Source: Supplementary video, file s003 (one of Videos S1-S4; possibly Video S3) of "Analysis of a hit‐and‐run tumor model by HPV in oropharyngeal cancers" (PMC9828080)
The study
The authors use human HPV type 16-positive oropharyngeal cancer cells (UDSCC2, "SCC2") that constantly make Cas9 and carry a doxycycline-inducible guide RNA, so that adding doxycycline switches on CRISPR editing of a chosen viral oncogene. They test what this does to the cells in culture and to tumors in mice.

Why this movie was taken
It is part of the cell culture tests of the editing system. The file has no label, so the condition is unsure: the set should cover guides against HPV16 E7, HPV16 E6 or HPV18 E7 (off-target control), and perhaps cells with no guide. Doxycycline was used at 10 µg/ml. Single panel, stain-free phase holographic imaging at 37°C and 5% CO2; there is no fluorescent marker, and grey level reflects the optical thickness of the cells. Frame interval and total duration are not given. Scale bar 100 µm, with 25 µm divisions.

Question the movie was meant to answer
How do the number, shape and spread of the cells change over time under this condition?

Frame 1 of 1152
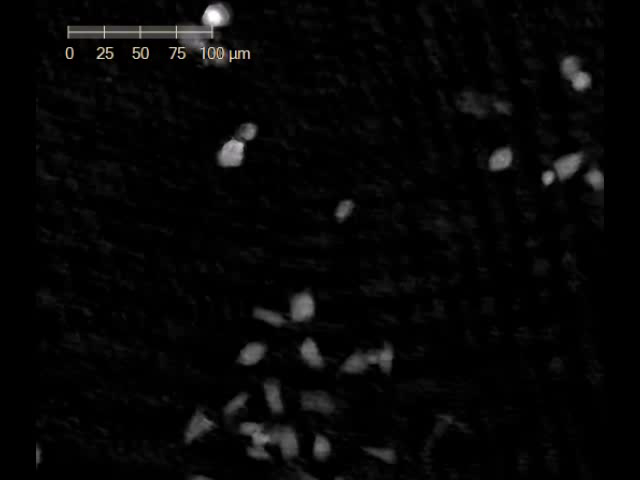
These are HPV16-positive oropharyngeal carcinoma cells, which grow as adherent epithelial cells and, in such tumors, depend on two viral proteins. From other work, E6 directs p53 to the proteasome and so blocks arrest and apoptosis, while E7 inactivates RB and frees E2F to drive S phase. The cells always carry Cas9, so doxycycline-induced guide RNA should let it cut the chosen oncogene. Losing E7 should restore RB's brake on division, and losing E6 should let p53 build up. An HPV18 E7 guide should have no matching target here, and this file does not say which guide is used.

At the start the culture is sparse, with roughly two dozen cells and much open substrate, so space does not yet limit growth. Most cells sit in a loose group, where spindle, wedge and polygonal bodies about 15-25 µm long suggest attached cells with modest spreading. The scattered cells elsewhere include rounder, optically thicker ones, some in pairs. These could be dividing, recently divided, weakly attached or dying, and one frame cannot separate these. The smallest round bodies may be shrunken cells or fragments. Nothing yet shows an editing effect; this is the baseline for later division, spreading or loss.

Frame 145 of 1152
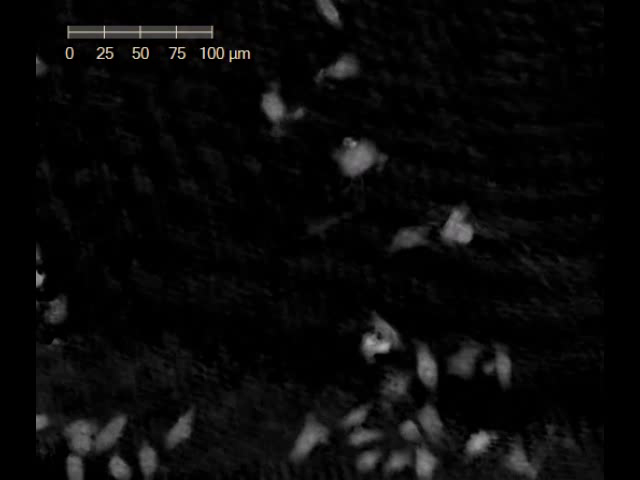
The carcinoma cells stay attached and keep dividing, with no widespread death or arrest visible. The wedge-shaped cell at the top of the main group draws in to a smooth, thick sphere by frame 95, stays single at 99 and is two touching bodies at 101. One then flattens while the other stays round, and both move toward the lone cell nearby. This is a resolved mitotic rounding and cleavage, so detachment and reattachment cannot explain it.

The large thick cell above the group has flattened and broadened, while its small partner became ring-like and shrank to fragments, probably dying. At the group's edge, another cell is a thick sphere by about frame 130, becomes two-lobed by 137 and ends lumpy beside a spindle-shaped neighbour. That could be a second cleavage, with blebbing or overlap as alternatives.

The whole group shifts together by roughly 80 µm, mostly keeping its arrangement, which indicates field drift rather than migration. Cells enter on one side and leave on the other, so raw counts cannot measure growth. Isolated losses alongside division do not identify the guide.

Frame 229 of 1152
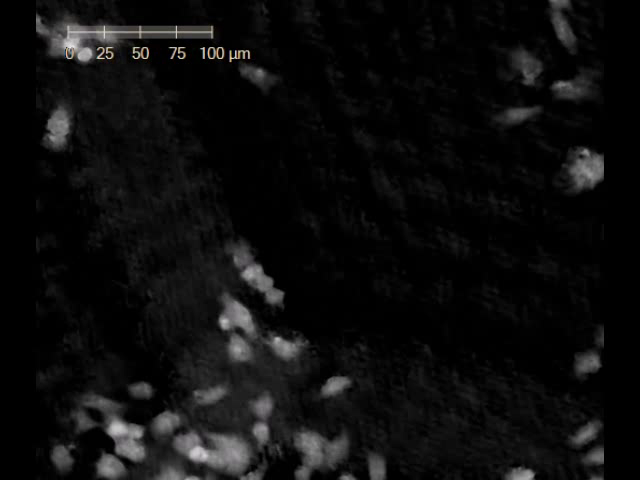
Several carcinoma cells are still cycling and completing mitosis. Above the large flattened cell, the isolated attached cell is a thick sphere at frame 163 and two touching round bodies by 167. By frame 201 they have spread into two cells beside their old neighbour, making three, so rounding, cleavage and respreading are all seen.

In the cells that drifted into view, an oval cell in the clump gives way to two smaller bodies between frames 195 and 199. Just below, a sphere at 203 is two bodies at 205, a clear division. A lumpy cell above the clump's pair then rounds up by 213, and a short chain of bodies now occupies that spot, though its cleavage is not resolved.

The large cell has stayed undivided and lumpy. The lumpy cell at the first group's edge gave way to two elongated attached bodies, so division is likelier there than death.

By now the field has drifted by about 180 µm in total and the first group has left it, so the denser group beside the clump is a different set of cells and does not measure growth. Repeated mitosis shows no uniform arrest, but that fits an off-target guide, incomplete editing or oncoprotein not yet depleted.

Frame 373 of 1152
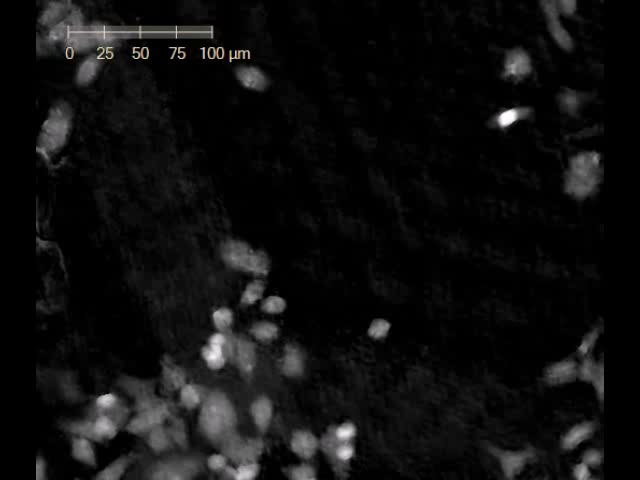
The carcinoma cells keep cycling, and the main group is becoming more crowded. Near its lower edge, one thick sphere gives way to several touching bodies. Later another sphere also becomes a doublet, which no longer stands out at the end, as expected if daughters flatten. A third doublet at the group's right side forms from a rounded cell and is still thick. These sequences suit mitotic rounding and cleavage, although crowding leaves overlap possible.

Reference cells elsewhere hardly shift, so this crowding probably reflects proliferation and rearrangement more than drift, with entry across the edge still possible. Within the group, several cells have spread into broad polygons, showing firm adhesion, while one spindle cell beside it became compact and moved roughly 50 µm into open space.

Not all cells respread: two bodies in the former chain stay small and rounded, and the large lumpy cell remains undivided. Near that cell, a thick rounded cell separates from a flat neighbour around frame 341, meets the nearby spindle cell by 345 and then lies over it, so the spindle's very thick centre at the end is a second cell on top, not contraction. The pair it came from could be sisters, but their cleavage is not resolved. Continued division argues against uniform arrest so far, without identifying the guide.

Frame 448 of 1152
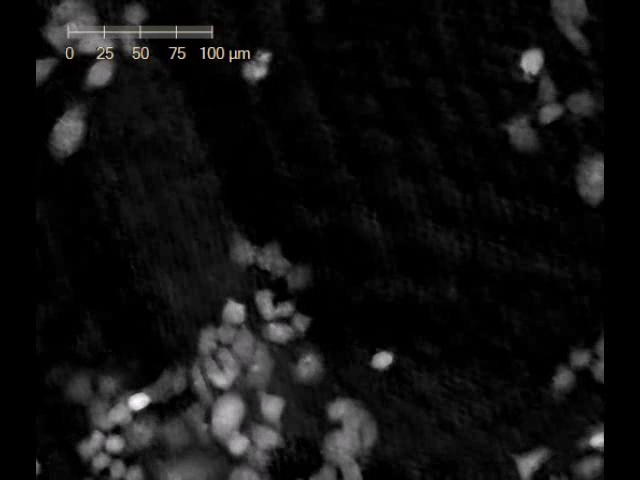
The carcinoma cells go through a fresh round of divisions, so the culture is still growing. The doublet at the group's right side has flattened into a broad, lobed patch, which supports cytokinesis and respreading. Along the upper edge, one attached cell thickened and gave way to two flatter bodies, while compact cells just below became pairs of smaller ones. Fragmentation remains possible for the smallest.

The rounded cell that had been lying on the spindle slides off and spreads beside it by frame 381. The spindle itself then rounds by 407 and is two touching bodies by 411, a clear division. Its neighbour rounds at the same time and is two-lobed at 413, with two bodies at 417, but these draw back together by 423 into one very thick sphere with small knobs. Cleavage that regressed, or one daughter climbing onto the other, would explain this; early apoptosis is also possible. The large lumpy cell remains undivided.

At the group's left side, spread polygons have been replaced by many small round cells, joined to the rest by a narrow strand. Several divisions plus crowding could explain this, but retraction or early detachment could too. Continued proliferation still leaves the guide unidentified.

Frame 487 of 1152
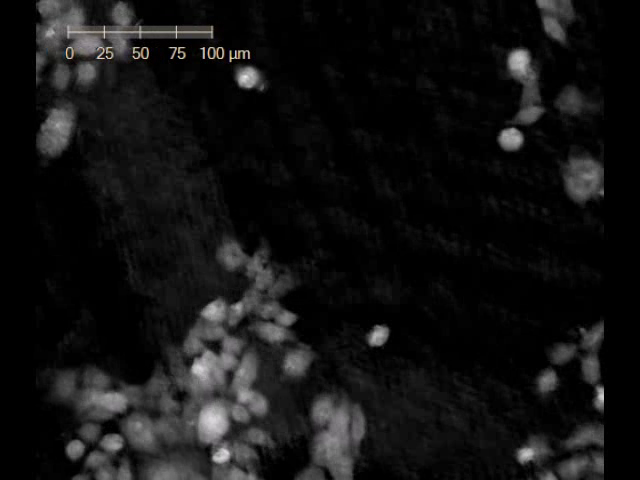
The carcinoma cells are still dividing and respreading. Near the culture's far-left cluster, an attached cell rounded, split into two small bodies within about a dozen frames, and left two flatter cells, a clear division. Beside the large oval cell in the main group, a polygon became a sphere, then two bodies, and another sphere deeper in the group gave way to smaller ones. A spread cell below the thick knobbed sphere has just rounded up, probably entering mitosis.

That knobbed sphere, by contrast, stays thick and undivided throughout, far longer than these divisions take, so mitotic delay or early death looks likelier than normal mitosis.

On the group's left side, many compact cells have flattened and broadened and the narrow strand has widened, which weakens my earlier suggestion of detachment. Compact cells below the upper edge have joined it, probably through renewed cell contacts. Repeated division still shows no uniform arrest, but cannot reveal the guide.

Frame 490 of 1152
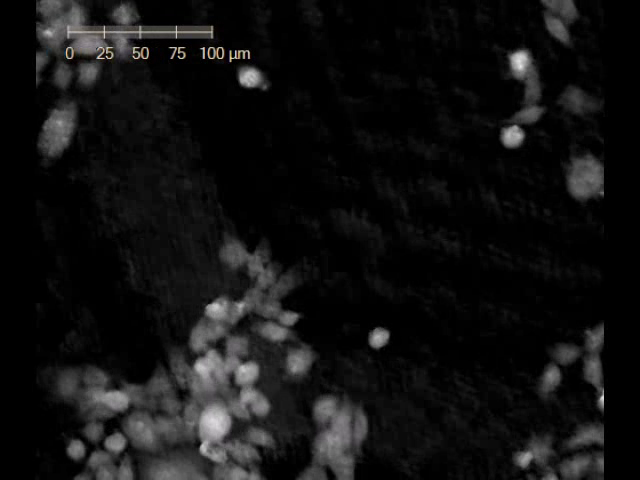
Another carcinoma cell in the main group has probably entered mitosis. The elongated, attached cell above the large oval cell drew in to a compact, thicker sphere within a single frame and is still round and undivided. In mitosis, cells loosen their substrate adhesions while actomyosin cortical tension and osmotic swelling round them up. That would explain the change here, though an early apoptotic contraction can look alike until the cell divides or fragments.

Just below the large oval cell, a small, very thick round body has become a lumpy, two-part shape. This could be cleavage, but its small size and irregular outline make blebbing or fragmentation just as plausible.

The cell below the knobbed sphere, which had just rounded up, remains a single sphere, as expected if it is still before cleavage. The knobbed sphere and the large lumpy cell are also undivided. Fresh rounding suggests that cells are still reaching mitosis, but this short interval says nothing new about the guide.

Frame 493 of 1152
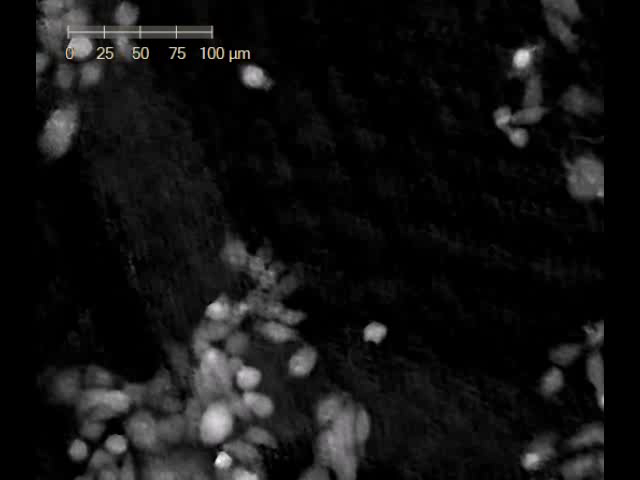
The mitotic reading now has direct support: the cell below the knobbed sphere, which rounded up earlier, has divided. It stayed a single sphere at first, then became two smaller touching bodies within one frame step, and both persist. Cleavage is quick compared with the rounded phase before it, as expected once chromosomes separate and the actomyosin ring constricts. The daughters are still compact and have not respread.

The knobbed sphere a few cell widths away remains undivided and very thick, now with fine projections. These could be retraction fibres or membrane protrusions, so mitotic delay and early death both stay open.

The two-part body below the large oval cell has contracted into one small, thick, compact body, which weakens cleavage and makes apoptotic shrinkage more likely. The newly rounded cell above the oval cell is still single, so its mitosis is unconfirmed. In the upper-left cluster, an oval cell has also become rounder and thicker, possibly entering mitosis.

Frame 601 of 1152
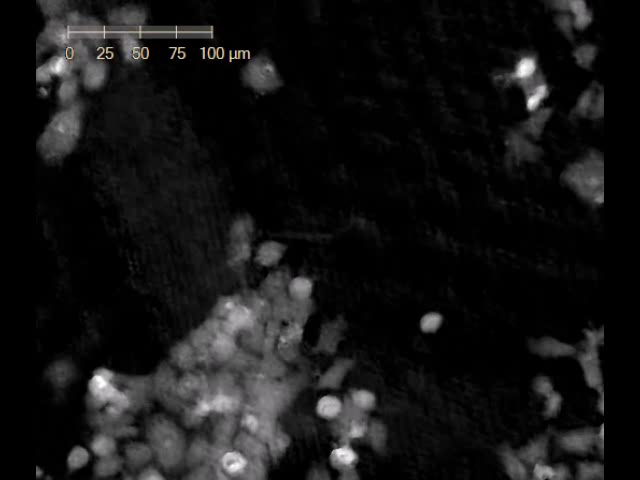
The carcinoma cells are packing into a more continuous sheet, probably because daughters respread and form junctions with their neighbours. Gaps in the main group close as compact cells merge into a broad patch. Beside it, the isolated oval cell gives way to two flat cells that stay near each other, a likely division. At the group's upper tip, a cell rounds up fully, then becomes a two-lobed elongated body, which also suits division.

The daughters below the knobbed sphere respread, completing that division. The sphere itself is still thick and undivided, so arrest or death stays likelier than normal mitosis. Past the spindle beneath it, a flat cell rounds by frame 587, is two-lobed by 593 and stays compact, either division or blebbing.

The large oval cell swells into a thick sphere about 24 µm wide by frame 533, turns lobed near 541, is round again by 549 and flattens between 563 and 569. It leaves one broad, smooth patch with no separated daughters, which suits mitotic exit without cytokinesis; overlapping daughters remain possible. The isolated thick cell near the scale bar flattens without dividing, showing that a compact shape alone does not prove mitosis.

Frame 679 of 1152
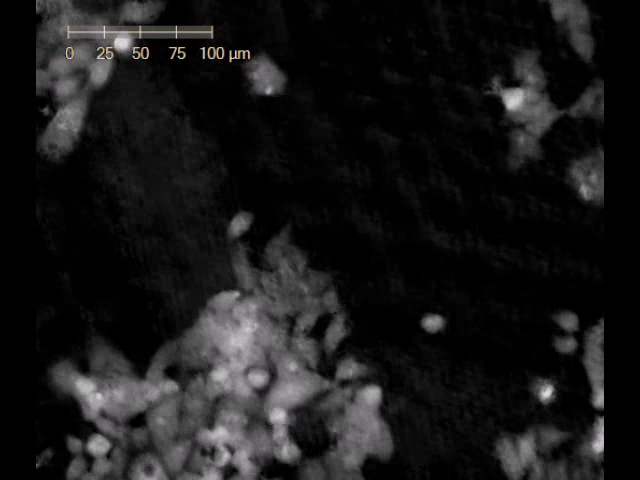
The main group is expanding through continued division and spreading. The single isolated sphere and the cell beside the scale bar barely moved, so field drift does not explain this. At the group's upper tip, an oval cell split into two small spheres that flattened and joined a thin, gapped front now reaching further into open substrate. Rounded cells at its lower right also flattened into a broad patch continuous with the group, probably through renewed adhesion and cell junctions. Waves of round bodies and doublets on the left flattened too, suggesting repeated divisions.

Near the right edge, a spindle cell rounded up and became two bodies, a likely division. Just below, a two-lobed cell became lumpy, then condensed into a small, very thick body that never respread, so apoptosis is likelier there. The compact two-lobed cell near the knobbed sphere flattened by about frame 625. The spindle touching that sphere then rounded by 641, and a cluster of bodies lay there at 653, a probable division. One thick body with fine projections persists, but I cannot be sure it is the same sphere. The large lumpy cell remains undivided. Proliferation outpaces these scattered losses, arguing against a strong, uniform editing effect so far.

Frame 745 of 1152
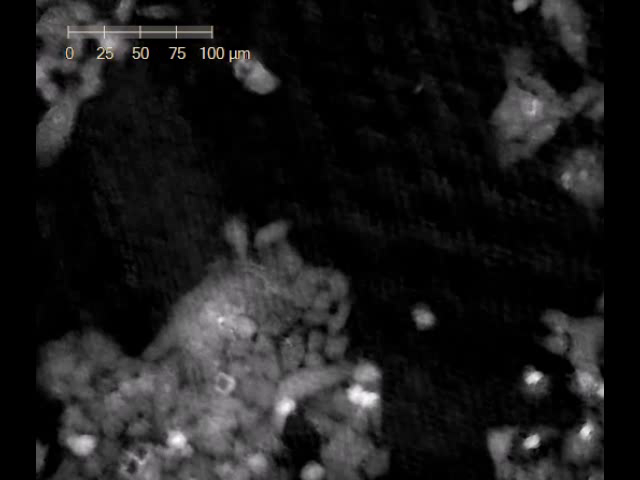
The carcinoma cells pass through another cluster of probable divisions, and the sheet closes behind them. At the group's right margin, several flat cells round up around a gap, peak as thick spheres near frame 723, then settle by frame 745 into small, closely packed cells, as expected if daughters respread and rejoin their neighbours. The pair of bodies near the right edge also flattens and joins adjacent cells.

At the group's lower-right corner, two spheres become about four small, very thick bodies by frame 701. Division would explain the number, but most stay compact, so failed respreading or death is possible. Beside the scale bar, the isolated cell becomes two bodies, either division or fragmentation.

The thick body I linked to the knobbed sphere stays round through frame 711, breaks into two or more bodies at 715 and flattens into the patch by about 735. Late division or blebbing followed by respreading would fit, and if it is the same cell, permanent arrest or death now looks less likely. A flat cell beside it rounds by 699 and is two bodies by 703, a clear division. The large lumpy cell remains undivided, and compact thick bodies persist near the right edge, so proliferation continues alongside possible losses.

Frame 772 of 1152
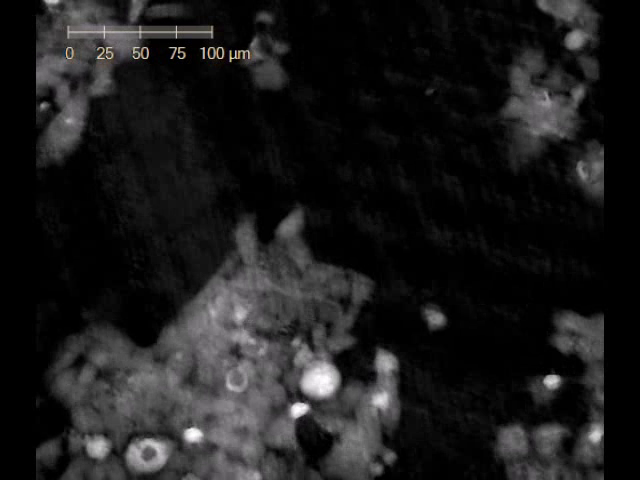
The carcinoma cells keep dividing inside the closing sheet, and one unusually large cell now appears to enter mitosis. The long, flat cell bordering the group's lower-right gap stays spread through frame 767, then contracts by 771 into a thick sphere about 25 µm wide, opening space where it lay. This flat cell lies where the large oval cell rounded and flattened without visible daughters around frames 533-569, and it is probably the same cell, although borders inside the sheet are unclear. Extra DNA content after that failed division could then explain its size, but this is a guess. Just above it, a smaller sphere appears by frame 754, becomes two bodies by 763 and then flattens, a likely complete division. A sphere in the left lobe follows a similar course.

Beside the scale bar, the upper body opens into a broken ring and fragments while its neighbour stays attached, favouring death of one over a successful division. At the group's base, a cell becomes a thick ring around a distinct core, perhaps a large vacuole or an engulfed cell. Several compact bodies at the lower-right corner have flattened, weakening my suggestion of death there.

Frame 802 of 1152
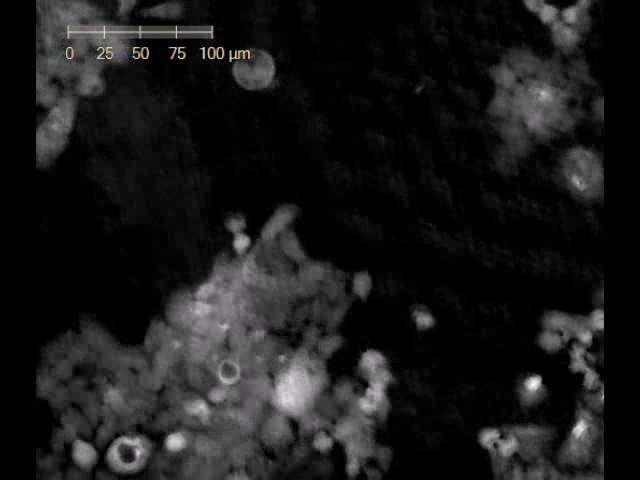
The carcinoma cells keep dividing at the sheet's edge, but the unusually large mitotic-looking cell seems to fail. It is still a sphere at frame 781, breaks into about four or five lobes by 783, then settles by about 799 into one broad, thick mass with no separated daughters. The several lobes suit an abortive, perhaps multipolar, cleavage, although violent blebbing at mitotic exit could look alike. Either would leave a polyploid cell, but overlapping daughters remain possible.

Normal-looking divisions continue nearby. On the upper-left margin, a sphere at frame 787 becomes two bodies by 792, which flatten back into the sheet. The left spindle at the tip rounds by 797 and is two touching bodies at 802.

Beside the scale bar, the broken ring closes into a hollow sphere by frame 781 and swells to about 28 µm by 795. It slides across the attached cell, which still shows faintly beneath or beside it. The ballooning therefore belongs to the partner that was breaking up and suits a dying cell taking up water. The ring-shaped cell at the base persists with a darker interior, favouring a vacuole over an engulfed cell.

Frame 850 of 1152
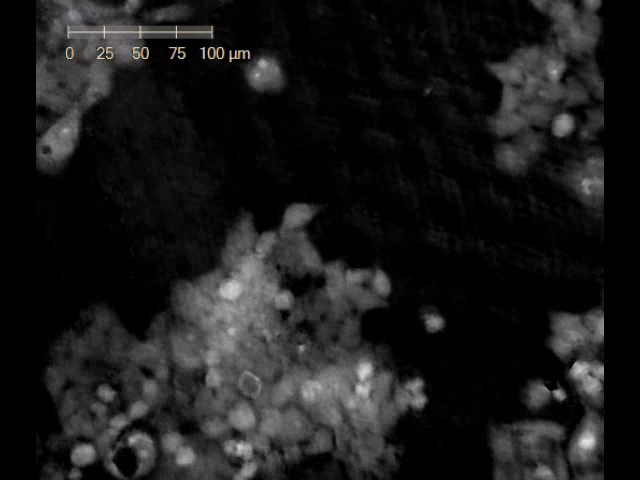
The carcinoma sheet keeps dividing and respreading, closing some gaps while others open. The unusually large mitotic-looking cell flattens into its neighbours by frame 818 without resolved daughters, so it survives for now; polyploidy remains possible, but hidden daughters do too. Above the closing lower-right gap, a sphere present through frame 826 is two bodies by 834, a likely cleavage, while an adjacent sphere becomes multi-lobed at 850, either division or blebbing. The pair at the upper tip has flattened into the front, completing that division. Along the upper-right margin, a sphere at 834 becomes lobed and flattens, bridging the formerly separate edge cell to the sheet. As cells round there, the thin sheet beneath the upper tip opens a new gap from about frame 823, still present at 850, probably because rounding cells withdraw from their neighbours.

Beside the scale bar, the hollow sphere loses its smooth rim from about frame 803 and collapses over the attached cell by 811. The attached cell then persists as a compact body with bright fragments on it. The ring-shaped cell at the base is now a rim around a larger dark cavity, supporting vacuole growth. Overall, division continues without uniform arrest.

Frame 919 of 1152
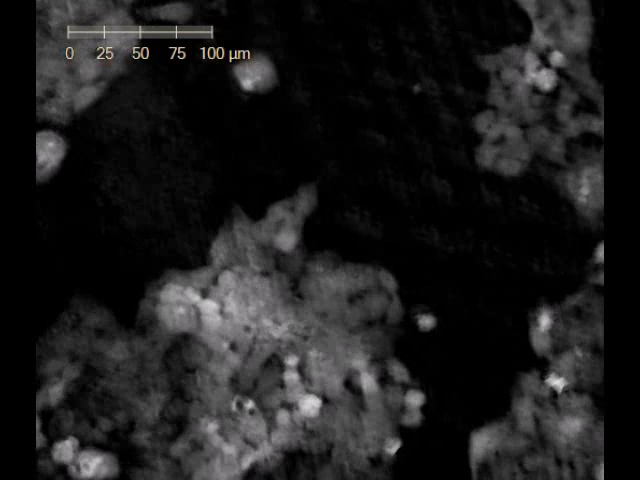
The carcinoma sheet keeps dividing and becomes more continuous, with daughters flattening into its remaining gaps. At its right margin, a cell rounds by frame 873, is two bodies at 885 and has merged into the edge by 896, a likely complete division. Spheres at the upper tip flatten too, and the gap beneath it closes. In the upper-right cluster, marginal spheres give way to a broad patch, while near the right edge separate cells join into a larger sheet.

The ring-shaped cell at the base widens its cavity through frame 873, then loses it between 885 and 896, leaving thick bodies. Vacuole collapse or expulsion of its contents fits, but survival is uncertain. A smaller thin ring inside the sheet shrinks and becomes irregular, possibly a degenerating cell. Nearby, one very thick sphere stays undivided from 885 onward, so delayed mitosis or death is possible.

The cell beside the scale bar stays attached, with a small ragged body at its edge that is probably a remnant of its collapsed partner. Local losses still do not stop expansion.

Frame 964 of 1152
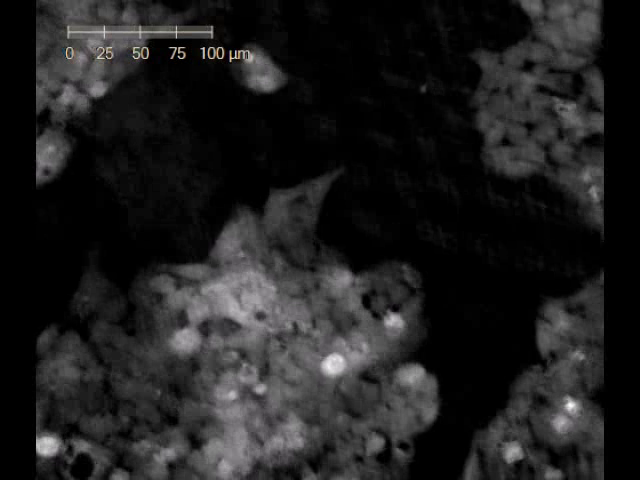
The carcinoma cells keep dividing, including an unusually large one that cleaves in two. On the group's upper-left margin, a broad cell rounds by frame 933 into a smooth sphere about 25 µm wide, elongates at 943 and is two irregular bodies at 945, which become two large spheres by 949-951. A third, smaller sphere appears beside them at 955 and is itself two bodies by 959, so it is a neighbour dividing rather than a third daughter, and a tripolar mitosis is unlikely. Most of these bodies have flattened by 964, though one of the large daughters is still round.

The very thick sphere deeper in the sheet stays undivided throughout, far longer than these divisions take, so mitotic arrest or death is now likelier. The thin ring nearby shrinks to irregular fragments, favouring degeneration.

The cell beside the scale bar rounds and shows two round bodies by 935 and a third lobe by 941, then draws back into one oval mass by 964. Blebbing, failed division or two cells staying stuck together could explain this. A faint, round ghost-like body moves around it, probably the remains of its dead partner. At the base, a dark cavity reopens, so the earlier vacuole collapse may not have been final.

Rounded cells on the lower-right margin flatten into a broad lobe, and the tip extends a pointed protrusion, so expansion continues.

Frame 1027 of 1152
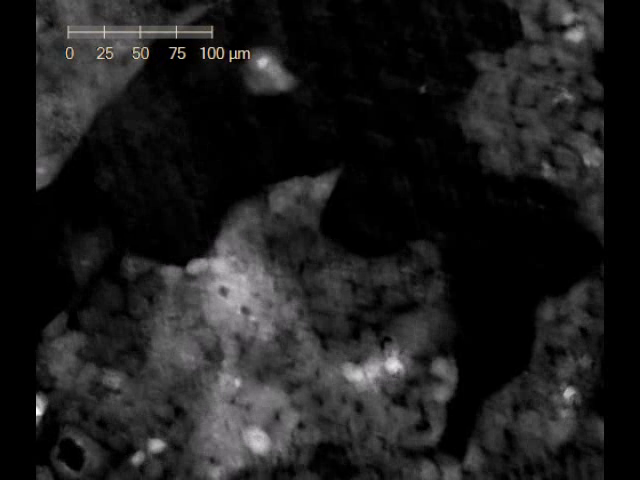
The carcinoma cells now behave more like a cohesive epithelium, closing gaps and smoothing their free edges while still dividing. The upper-left sheet takes in its rounded edge cell, closes the hole beside it between frames 1021 and 1027 and ends with a nearly straight border. The notch between the main group's tip and right lobe becomes a smooth concave arc. Such edges suggest tension carried between cells through adherens junctions and actomyosin, though neither is labelled here.

In the right lobe, several small spheres around open gaps at frame 985 have flattened by 995, consistent with daughters respreading. On the upper-left margin, two neighbouring cells are spheres at 1021, and several smaller bodies lie there at 1025 before flattening at 1027, probably two divisions close together.

The very thick sphere never clearly divides; it becomes several irregular lobes by 1021 and comes to lie against a ragged thick body, making death likelier still. The basal cavity stays open, so its earlier loss was not final. The cell beside the scale bar keeps changing shape, with a rounder body resting on a flat one at times, so I cannot tell whether it is one cell or two. Local losses still do not stop expansion.

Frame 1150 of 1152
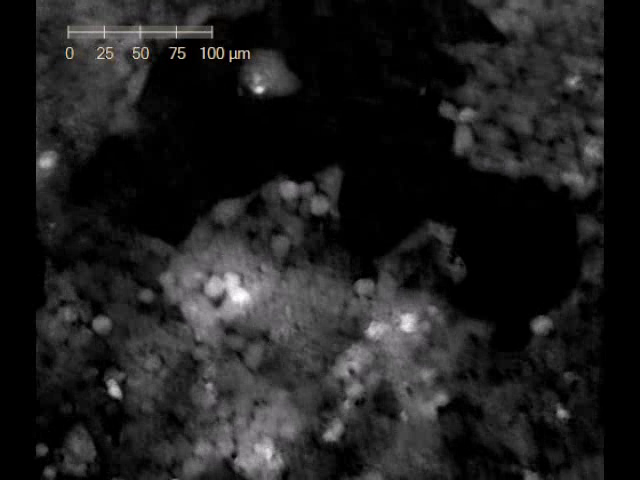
The carcinoma cells finish the movie still proliferating, and their separate sheets have now fused. The channel between the main group and the right-hand sheet closes from its base by about frame 1083, leaving a rounded bay, probably through crowding, spreading and new cell contacts. Cells divide to the end: in the middle of the main group a thick sphere at frame 1145 is two touching bodies at 1147, and by 1150 several small round bodies also sit beneath the upper tip, probably including new daughters.

Near the closed channel, a broad, smooth, flat area contracts at frame 1087 and is a very thick sphere about 30 µm wide at 1089. It stays round through 1105, breaks into lobes by 1107-1109 and spreads into a flat patch by about 1125, with no daughters resolved. This repeats the earlier large cell's probable failed division and could be a polyploid cell re-entering mitosis, although its identity is a guess.

The basal cavity, still wide at 1091, shrinks to a small hole by 1099 and is gone by 1129, leaving a lumpy body that has respread by 1150. The cell beside the scale bar stays attached and no separate daughters spread away from it. Sustained growth fits an off-target or no-guide culture, but incomplete oncogene editing remains possible.

